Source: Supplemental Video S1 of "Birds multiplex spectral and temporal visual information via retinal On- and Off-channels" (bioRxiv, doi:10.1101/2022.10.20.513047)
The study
The authors record light-driven spikes from the ganglion cell layer of isolated dorsal retina of poultry chicks (1-14 days old), using a 64 × 64 multielectrode array (2.67 × 2.67 mm, 42 µm electrode spacing), and survey how the retina responds to light.

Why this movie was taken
It belongs to the check of which cell types were recorded (retinal ganglion cells or displaced amacrine cells). It is a montage of the electrical images of three spike-sorted units (Figure 1f, h, i), apparently three side-by-side panels, probably in that order. It is not a microscope image: each pixel is presumably one electrode, and the false colour shows the voltage averaged around many spikes of that unit. No colour key is given; dark probably means more negative voltage and bright more positive. No dye or genetic label. The panels may be cropped. 50 frames, probably the 10 samples before and 40 after the spike, at about 18 kHz (about 3 ms in all); shown 500 times slower than real time. No scale bar or clock.

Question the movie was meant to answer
Where on the array does each unit's averaged electrical signal appear, and how, if at all, does it change in position and shape over time?

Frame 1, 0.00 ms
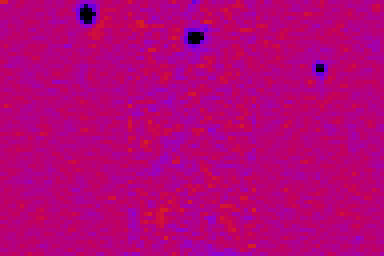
Each panel follows one neuron in the ganglion cell layer of an isolated chick retina lying on the electrode array. Retinal ganglion cells here collect signals from bipolar and amacrine cells and send spikes along axons that run across the inner retinal surface to the optic nerve head. Displaced amacrine cells share the layer but have no axon in the optic nerve. When either cell spikes, sodium channels open, typically first and most densely near the axon initial segment, and the inward current leaves the nearby extracellular fluid negative. The experiment asks whether that sink then travels in a line, as a ganglion cell axon should make it do, or stays local or spreads around the cell, as expected of an amacrine cell.

All three cells already show one compact dark patch. If ten samples precede the spike, its peak should come only near 0.55 ms, so these patches probably precede the main sodium current. Their sign is not given: they could be outward current as the membrane charges toward threshold, a sink that starts early, or a filtering effect. They span about five, four and two electrodes (roughly 200, 170 and 85 µm), which probably reflects current strength and distance from the electrodes more than soma size. No track leaves any patch, so none of the cells can be identified yet.

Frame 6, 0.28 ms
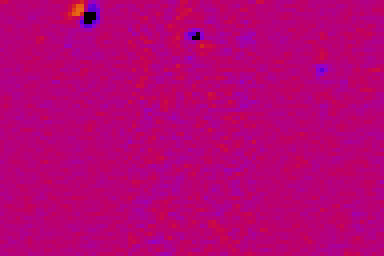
All three neurons seem to be approaching their spikes: the early patch at each cell body fades on the way to the expected spike time near 0.55 ms. The third unit holds one or two strong electrodes until 0.22 ms and is almost blank by 0.28 ms. The second contracts steadily, to about three electrodes, without leaving its site. Fading is what either a pre-spike outward current giving way to inward current, or a filter effect ending, would look like.

The first unit does more. Its dark patch withdraws from one side and re-centres about one electrode diagonally away (roughly 40-60 µm), while a bright patch of about six electrodes grows on the vacated side from about 0.22 ms. Two opposite signs side by side mean current entering the cell at one place and leaving at another. If the bright side is the inward one, the spike is starting there, probably near the initial segment, and returning through the rest of the soma or the dendrites. The opposite assignment, a sink moving on and repolarisation behind it, is still possible. None of the units is identified yet.

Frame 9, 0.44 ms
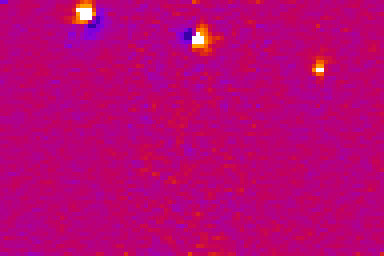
All three neurons now probably fire: the signal at every cell body reverses at 0.30-0.34 ms and the new bright phase grows toward the expected spike time. Although unlabelled, this phase is probably the negative one, the sodium sink, because it grows larger than the patch before it and arrives when the average should be at its spike. The third unit reverses over the same electrodes and just to one side, with no displaced partner.

The second unit's bright phase starts on one side at 0.33 ms and covers the original site by 0.44 ms, while an opposite signal builds about three electrodes away (roughly 120 µm) on the other side. In macaque ganglion cells, somatic signals begin with a strong negative peak and dendritic ones with a positive peak (PMC10659265), so this side is probably dendrite passing the return current outward. The first unit's dark patch moves one or two electrodes further in its earlier direction and weakens, perhaps dendritic return current too, and a faint dark trace appears beyond the cell on another side. Neither forms a track long enough to identify the cell.

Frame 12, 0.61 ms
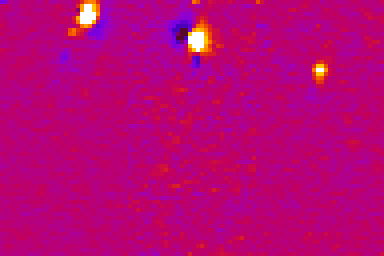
All three neurons pass the probable peak of the somatic spike, with the sink at its widest in the first two (about 24 and 27 electrodes) and steady in the third, and the first neuron appears to send its spike into an axon. A faint positive trace, already present at 0.44 ms, now lies about 0.5 mm out, and behind it the sink reaches roughly 0.2 mm from the cell. Outward current from membrane still being charged, followed by sodium entry, is the order expected of a spike moving away from the soma. The path is too short to give a reliable speed, and some amacrine cells also have axon-like processes.

The first unit's diagonal positivity weakens beside the somatic sink, in keeping with dendritic return current. The second unit's lateral positivity deepens and broadens to about 40 electrodes, now centred about four from the soma, so a large part of its dendritic field may lie on that side. A separate positive spot emerges on another side of this soma, perhaps the front of its axonal spike.

The third unit's negativity extends about one electrode; a faint opposite trace beyond it is close to noise.

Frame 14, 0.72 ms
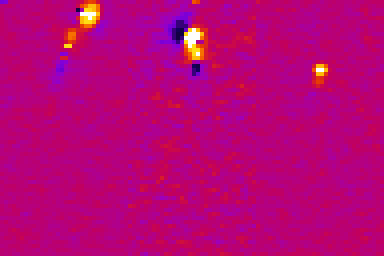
The first neuron keeps sending its spike away from the soma, which strengthens the case for an axon. The sink's front reaches about 0.4 mm, up from 0.2 mm (roughly 1.5 m/s), and the faint positivity ahead of it lies about 0.6 mm out. One axonal electrode, 0.35 mm from the soma, is far stronger than its neighbours. Beside the soma, one electrode turns strongly positive from 0.66 ms on the side where the somatic sink began, so repolarising potassium current is probably starting where the spike started.

The second neuron now resembles this. The positive spot moves out to about 0.34 mm with the sink following at 0.2 mm, so an axon is likelier than before. A notch in its somatic sink suggests that repolarisation is starting there too. Its lateral positivity peaks at about 0.66-0.72 ms, its centre some four electrodes away; that shift is partly the somatic sink encroaching on its near side, so it need not be active dendritic spread.

The third unit's sink barely changes and no clear moving pair is visible, so it remains unidentified.

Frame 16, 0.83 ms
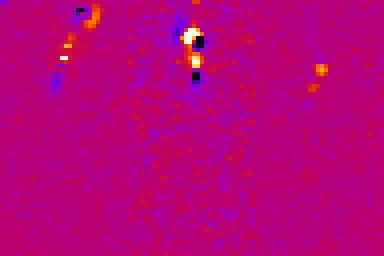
All three neurons now seem to carry spikes away from their cell bodies, broadly in the same direction. If the panels share a retina and orientation, this is what ganglion cell axons converging on the optic nerve head should do. The first unit's sink moves to about 0.4 mm (front 0.5 mm) with a faint positive front ahead. It is strong at two single electrodes about 0.13 mm apart and weak between them, an early hint that sodium entry is concentrated at spaced sites, as at nodes in patchy myelin, although uneven electrode contact could do the same. The second's sink detaches from the soma and reaches about 0.25 mm, positivity leading it by about 0.2 mm. In the third, a negative spot separates from the somatic patch and shifts one or two electrodes outward, with faint positivity ahead.

Repolarisation meanwhile spreads over the cell bodies. Strong positivity appears in the second from 0.77 ms and replaces the sink over about six electrodes, opposite its probable dendrites; in the first it widens from the side where the sink began. The second neuron's lateral positivity fades with the somatic sink, as a dendritic return current should.

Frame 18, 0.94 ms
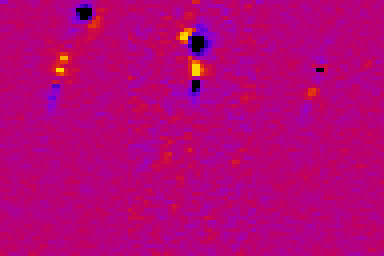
All three cell bodies now repolarise while their spikes are still travelling outward. The first unit's perisomatic positivity expands at 0.88 ms, the second's spreads over most of its former sink, and the third flips to a sharp positive patch by 0.94 ms. A strong negative peak followed by a slower positive one is the usual somatic waveform of ganglion cells (PMC10659265), here probably carried by potassium current, so no second spike or coupled neighbour is needed. The three cells do this almost together because each average is presumably aligned to that cell's own spike; the match says nothing about coupling.

The axonal evidence strengthens. The first unit's sink moves to about 0.55 mm (1.4 m/s), the second's to 0.33 mm (0.7-0.8 m/s) and the third's to 0.25 mm (about 0.5 m/s). In the first, the strongest electrode passes from one site to the next about 0.13 mm further out. In the second, the sink lingers on the dendritic side of the soma after the rest has reversed, so inward current may be reaching the dendrites later than the soma.

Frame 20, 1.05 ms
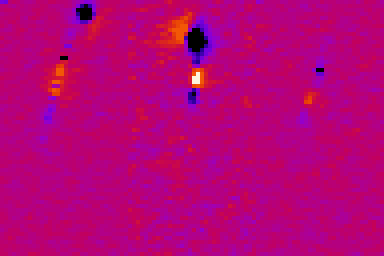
All three neurons keep sending their spikes outward, and repolarisation now begins to follow along the same paths. The sink advances to about 0.7 mm in the first unit (1.3 m/s), 0.43 mm in the second (0.9 m/s) and 0.32 mm in the third (0.6 m/s), making the third neuron's axon clearer. In the first two, positivity now both leads and trails the sink. That three-part sequence, membrane charging, sodium entry, then repolarisation, is the typical signature of a spike passing along an axon (PMC10659265).

In the first axon, one strong site about 0.5 mm out turns abruptly from strongly negative to strongly positive just after the sink has passed, while its neighbours stay weak. Strong inward then outward current at the same spot fits an exposed node better than a display error, though close electrode contact could add to it.

The second neuron's lateral area reverses too and becomes a broad negative fan of about 44 electrodes, while a weaker negativity appears beside the first soma where its early positivity had been. Positive first and negative later is the dendritic pattern, so this is probably delayed inward or passive return current in the dendrites.

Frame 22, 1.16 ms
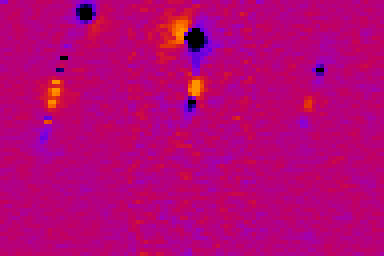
All three neurons keep conducting outward along single, nearly straight paths. The first unit's sink moves to about 0.9 mm (1.3-1.8 m/s), the second's to 0.5 mm (0.8 m/s) and the third's to 0.37 mm (about 0.5 m/s); the faint positive fronts ahead are roughly 1.3, 0.7 and 0.6 mm from their somata. These lengths, without visible branching, favour ganglion cell axons, though amacrine cells with long axons are not excluded.

The second unit's lateral negativity reaches its peak, over nearly 50 electrodes, while the soma beside it is strongly positive. The two have swapped signs since the spike peak, as expected when current leaves the repolarising soma and enters the dendrites. Its trailing positivity follows the axonal wave by two or three electrodes but stays weak.

Along the first axon a second strong site, about 0.13 mm beyond the first, turns strongly positive where the sink has just passed. The second and third axons show no such isolated sites, so this discontinuity probably belongs to the first axon, as saltatory conduction between nodes would produce, rather than to the recording as a whole.

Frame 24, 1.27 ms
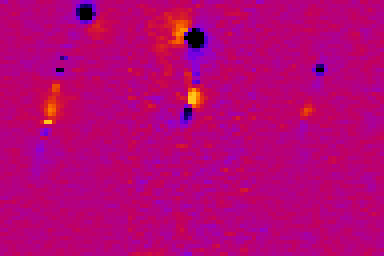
All three neurons keep conducting outward, with repolarisation moving behind each spike. Sinks reach about 1.0 mm in the first unit (roughly 1.2 m/s for this step), 0.62 mm in the second (0.9 m/s) and 0.44 mm, faintly, in the third (0.6-0.7 m/s). In the second, positivity near the soma fades while its far end keeps pace with the spike. In the first, one strong positive site weakens as the next, about three electrodes further out, holds, and a new strongly negative site lights up about 1.2 mm out. Sites that switch on and recover in order, each staying in place, fit sodium entry at successive nodes.

The first axon's sink is also the most drawn out, covering about 0.4 mm at once. Saltatory axons in quail retina have a longer active stretch than non-saltatory ones, and a longer stretch goes with faster conduction (PMC12576306).

The second neuron's lateral negativity weakens, so the probable dendritic inward current is past its peak. The perisomatic positivities persist, the second shrinking slightly.

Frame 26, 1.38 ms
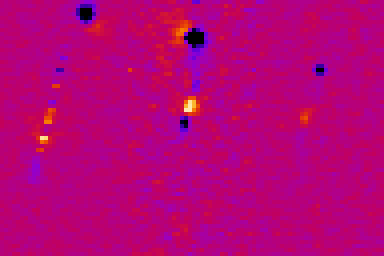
All three neurons keep conducting, while the late positivity at their cell bodies begins to wane. The first axon's sink moves to about 1.3 mm, the second's to 0.73 mm (1.0 m/s) and the third's to 0.52 mm (0.7 m/s), still without visible branches. The first covers about 0.25 mm in this step, more than its average, because the strongest signal passes to a new site about 1.35 mm out; single steps along this axon are therefore poor measures of speed.

The first axon's strong sites recur every three to five electrodes, roughly 0.13-0.2 mm. Nodes spaced along patchy myelin could produce this. In quail retina sodium channel clusters lie on average about 77 µm apart (PMC12576306), so a 42 µm grid may miss some, and an oblique axon passing electrodes at regular intervals could also shape the pattern.

The second neuron's axonal sink strengthens, perhaps from closer contact, while its lateral negativity keeps fading, as expected if dendritic current is ending. Perisomatic positivity loses edge electrodes in the first two units.

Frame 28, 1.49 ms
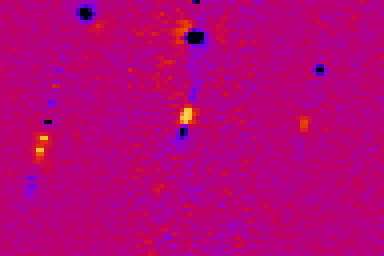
All three neurons keep conducting toward the same side, while repolarising current around their cell bodies decays further. The first axon's sink reaches about 1.4 mm (1.5 m/s), the second's 0.83 mm (0.9 m/s) and the third's 0.58 mm (about 0.6 m/s), with positive fronts ahead at roughly 1.9, 1.0 and 0.8 mm. None visibly branches, as expected of ganglion cell axons.

Along the first axon, the site about 1.2 mm out passes from strongly negative to strongly positive, while a new negative site strengthens about 0.3 mm further out. Inward then outward current at a fixed point, repeated at the next, fits nodes recovering in order after the spike. The second axon's sink dips and partly recovers, probably as the wave passes between and over electrodes rather than from a change in current.

The perisomatic sources lose edge electrodes, and the second neuron's lateral negativity fades, as expected if dendritic current is ending. A positivity strengthens at a single array-edge site behind the second soma; it is unlike the rest of the image and its origin is unclear.

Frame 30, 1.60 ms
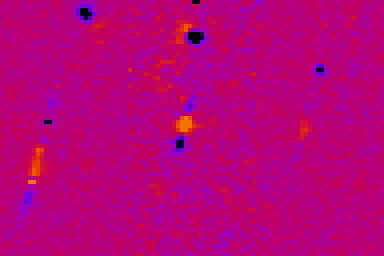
All three neurons keep their spikes travelling outward while the first stretch of axon behind them returns toward rest. The second axon shows this best: the weak positivity linking its soma to the trailing phase largely fades, leaving a separate positive, negative, positive train that moves outward together, membrane charging ahead of the spike, sodium entry in the middle and repolarisation behind. Its sink advances to about 0.93 mm (0.9 m/s) and looks weaker in this frame, while the positive front ahead deepens; changing electrode contact could explain both.

The first axon's sink reaches about 1.6 mm (1.8 m/s for this step), its front now about 2 mm from the soma. A site about 1.8 mm out turns from positive to negative by 1.54 ms as sodium entry arrives, and the older negative sites fade. The third's faint sink moves one to two electrodes and weakens.

The perisomatic positivity of the second unit loses corner electrodes and its lateral negativity shrinks, consistent with ending dendritic current. The array-edge positivity behind it strengthens, still unexplained.

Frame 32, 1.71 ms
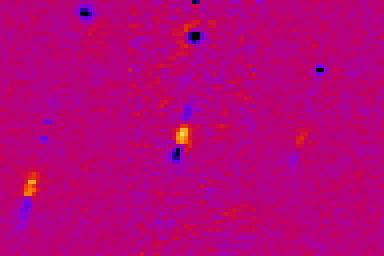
All three neurons keep conducting along single outward paths, while the repolarising current at the first two cell bodies now decays quickly. Strongly positive electrodes fall by more than half in both, consistent with perisomatic membrane settling toward rest, though a filtering effect running out would look similar. The third cell's core barely changes. The second neuron's lateral negativity is almost gone, so its dendritic current is probably nearly over.

The second axon's sink advances about two to three electrodes (1.0 m/s, to roughly 1.05 mm) and strengthens while the positive front ahead weakens slightly. This opposite change fits varying axon-electrode contact better than a failing spike. The third's faint pair advances about two (0.7 m/s).

The first axon's sink moves to about 1.85 mm (1.8 m/s), so there is no sign of slowing. It strengthens distally and shortens from the soma side. Behind it, the strong positive site at 1.2 mm fades as another, about four electrodes further out, appears, continuing the ordered recovery of successive sites.

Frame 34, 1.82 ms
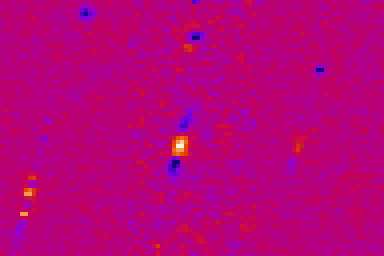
All three neurons keep conducting outward while the repolarising positivity now recedes at every cell body. The third cell's core, almost unchanged last time, weakens too. The array-edge positivity behind the second soma also fades.

The second neuron's lateral negativity has gone, but a weak negative patch about two electrodes wide remains beside its soma, on the side facing its axon. It is only a few times the noise and has not moved, so it cannot be called a new travelling spike.

The first axon's sink moves to about 2.0 mm, with its positive front at 2.3-2.4 mm. It breaks into single strong electrodes some four to five rows apart with weak signal between; the furthest was still positive at 1.71 ms and has now turned negative, as a node does when sodium entry reaches it. This repeated jump strengthens the saltatory reading. The second's sink advances about three electrodes (1.1 m/s, to about 1.15 mm), strengthening as its trailing positivity follows; its smooth progress from electrode to electrode looks non-saltatory. The third's faint pair moves about two.

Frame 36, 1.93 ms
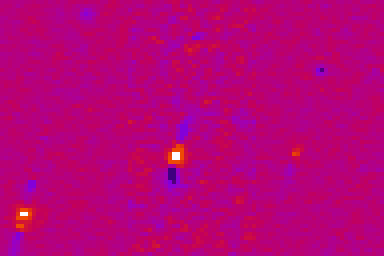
All three neurons lose most of the repolarising positivity at their cell bodies while their axons go on conducting. The first's core fades by 1.87 ms and is a trace by 1.93 ms, the second's follows within a sample, and the third keeps one weakened electrode. The soma has been positive for about 1.1 ms, longer than its sink lasted (about 0.5 ms), as slower potassium-driven repolarisation should be, although a filter may have shaped the tail. The similar timing is expected if each average is aligned to its own spike. The small negative patch beside the second soma weakens without moving away. The array-edge signal disappears too.

The first axon's positive front nears the array edge, with the sink about 2.2 mm from the soma. The sink gathers at one strong site and begins further out, while an earlier negative site turns positive. The second's sink advances two to three electrodes (about 0.9 m/s, to roughly 1.25 mm), strong, with a weakening positive tail. The third's faint pair advances one to two. No axon visibly branches.

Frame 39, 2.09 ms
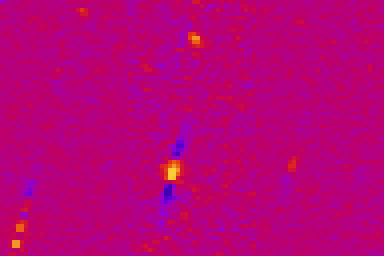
The first two neurons' cell bodies pass through baseline into a second negative phase instead of settling at rest. In the second, a negative patch two to three electrodes across appears by 2.04 ms over the repolarised soma and strengthens; in the first, a smaller one follows. The third just loses its positivity. Late inward current, a smeared second spike in cells that fire closely spaced spikes, or filter rebound could all do this; that the cells match in time does not decide, because each average is presumably aligned to its own spike. No new wave has left either soma.

The axons keep conducting. The second's sink advances about four electrodes to 1.45 mm (1.1 m/s), with positivity ahead at about 1.7 mm and a deepening positive tail. The third's faint pair moves nearly three (0.7 m/s), its sink about 1.0 mm out. The first's positive front has left the array; behind it, one strong site falls from strongly negative to weakly positive while negativity strengthens at sites further out, four rows apart, continuing node-by-node recovery.

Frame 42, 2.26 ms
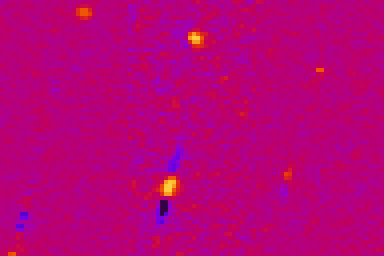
All three cell bodies now reach the late negative phase, so it is no longer limited to two neurons. The third switches from background to a negative patch one to two electrodes across by 2.15 ms and holds it. The second's patch strengthens and widens to about four electrodes, and the first's broadens by about an electrode. The patches stay in place, with no new wave leaving them. Late inward current, averaging over closely following spikes and filter rebound remain open.

The axons continue to conduct. The second's sink reaches about 1.6 mm (1.0 m/s) while the positive front ahead of it deepens sharply, to about 1.85 mm; the sink itself changes little, so closer electrode contact there is likelier than a stronger spike. The third's faint pair moves two to three (0.7 m/s, to about 1.1 mm). Along the first, a site that was negative at 2.09 ms turns positive by 2.20 ms, and negativity fades at the next site while persisting at the array edge, so the spike itself is leaving the array.

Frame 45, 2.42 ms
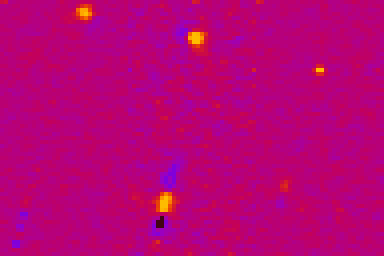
All three cell bodies deepen their late negative phase while the axons go on conducting. The first neuron's patch strengthens most and fills about three to four electrodes, the second's core becomes uniformly strong, and the third's two electrodes also strengthen. A weak positivity forms beside the second soma by 2.37 ms, on the same side as its probable dendrites. Negative soma with positive dendrites repeats the layout of the spike itself, as an average smeared by closely following spikes, or a filter echo of the spike, would predict; a late inward current with dendritic return could also do it. No new wave leaves any soma.

The second axon's sink advances about four electrodes (1.1 m/s, to about 1.8 mm), with its positive front at about 2.0 mm. The front's core shrinks while the tail fades, in keeping with changing electrode contact. The third's faint pair advances nearly three (0.7 m/s), its sink about 1.2 mm out.

The first axon's sink leaves the array edge by 2.37 ms as a positive site appears just behind it and older positive sites weaken, so its repolarisation is also moving off the array.

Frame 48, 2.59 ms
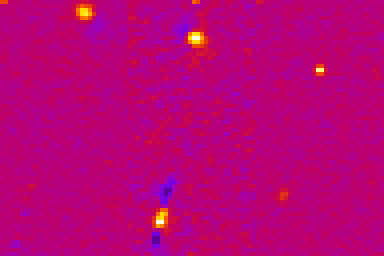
All three cell bodies strengthen their late negative phase again, so the process behind it has not yet peaked. The second and third cores are clearly stronger by 2.59 ms, the first's only slightly. The weak positivity beside the second soma persists, and a similar faint one lies beside the first on its probable dendritic side, so both cells repeat the spike's soma-dendrite layout. No new wave is seen leaving any soma.

The second axon keeps conducting: its leading positivity, sink and trailing positivity each advance about four electrodes (1.0 m/s, sink now 1.95 mm out, front at about 2.2 mm near the array edge). Their almost constant spacing shows one spike passing, with charging ahead and repolarisation behind. The front weakens while the tail deepens, though uneven brightness steps make single-electrode strengths uncertain. The third's sink moves about three (0.7-0.8 m/s, to about 1.4 mm), but its leading positivity is almost lost in noise.

The first axon's positive sites fade as recovery nears its end. One weakly negative electrode appears behind them on the same line, and faint negative patches follow the second's tail. Both are near noise, so they cannot show whether the late phase travels along the axons.

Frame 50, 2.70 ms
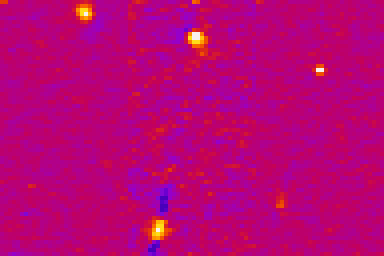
The cell bodies of the second and third neurons strengthen their late negative phase again, while the first changes mainly by its peak shifting toward the axon-facing side. In the second, the strongest core grows to about two by two electrodes, and weak negativity extends two or three electrodes from the soma on the axon-facing side. A closely following spike starting down the axon, late current, or a filter echo could produce this; the movie ends before it can be seen to travel.

The second axon's sink and tail each advance about three electrodes in the last two samples (1.0-1.1 m/s, sink about 2.1 mm out), while its leading positivity begins to leave the array after about 2.3 mm without a visible branch. The third's sink moves about two (0.7-0.9 m/s, to about 1.5 mm) and is still on the array.

The first axon's positive sites have almost gone, so its membrane is back near rest along the whole visible path. Its weakly negative electrode stays put, so it gives no support for a late phase travelling along this axon.

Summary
Ganglion cell layer neurons spike when sodium channels open, making nearby fluid negative; outward current then makes it positive. An axon repeats this along its length. No polarity key is given, but the bright phase is probably the negative sink: it is the largest phase along every axon, and all three axonal bright waves trace back to the soma at about 0.60 ms, close to the expected spike sample (0.55 ms). So the movie opens before the spike, with a pre-spike signal of opposite sign at each soma. The somatic sink lasts from about 0.3 to 0.85 ms, and repolarising positivity follows until about 2.0 ms. From about 0.6 ms a positive, negative, positive wave leaves the first two cells, then the third, all broadly the same way. Fitted speeds are about 1.6, 1.0 and 0.7 m/s. The first wave's front nears the array edge at 1.93 ms and the second's starts to leave at 2.70 ms; the third is still on the array. From about 2.1 ms the cell bodies turn negative again, unexplained, without a clear new wave.

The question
The movie answers this clearly for two units and less securely for the faint third. Each signal starts at one site two to five electrodes across (0.00 ms), reverses there, and sends a wave along a single narrow path (0.83, 1.38 and 1.93 ms). The visible paths cover about 2.6, 2.3 and 1.5 mm without branching, while the somatic signals stay in place. Long, similarly directed paths favour ganglion cell axons over displaced amacrine cells. This is not proof: the optic nerve head is not shown, fine branches could be missed, and shared orientation is assumed. These conclusions do not depend on which sign is which.

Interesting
1. The first axon is the fastest and the only discontinuous one: isolated sites three to five electrodes apart turn strongly negative, then positive, in order (signal peaks about three times the troughs, against 1.2 in the others). This is probably saltatory conduction between nodes. The study calls one of its three units saltatory, and this panel fits it, so the panel order may differ from the assumed one. In quail retina saltatory axons average 1.25 m/s and non-saltatory ones 0.71 m/s, with sodium channels clustered at gaps in the myelin (PMC12576306). I am fairly sure of the discontinuity, less of node spacing, because an oblique axon is sampled unevenly by a 42 µm grid. Test: fill the cell and stain myelin and sodium channels along its axon.

2. The second neuron's lateral area is positive during the somatic sink (0.4-0.8 ms) and negative while the soma repolarises (about 0.95-1.65 ms); the first shows a weaker version. Positive then negative is the dendritic waveform known in macaque ganglion cells (PMC10659265), so these are probably dendrites on one side of the soma, first carrying return current. I am fairly confident of the dendritic origin, unsure whether they spike actively. Test: fill the cell, align its dendrites with the electrical image, and apply tetrodotoxin locally to them.

3. The pre-spike signal and the late somatic negativity (from 2.1 ms) are harder to explain. Their timing is similar in all three cells, but each average is presumably aligned to its own spike, so synchrony does not reveal a cause. The late phase repeats the spike's soma-dendrite layout, as closely following spikes or a filter echo would. I am sure both appear, not that they are biological. Test: average unfiltered traces from isolated spikes over a longer window.

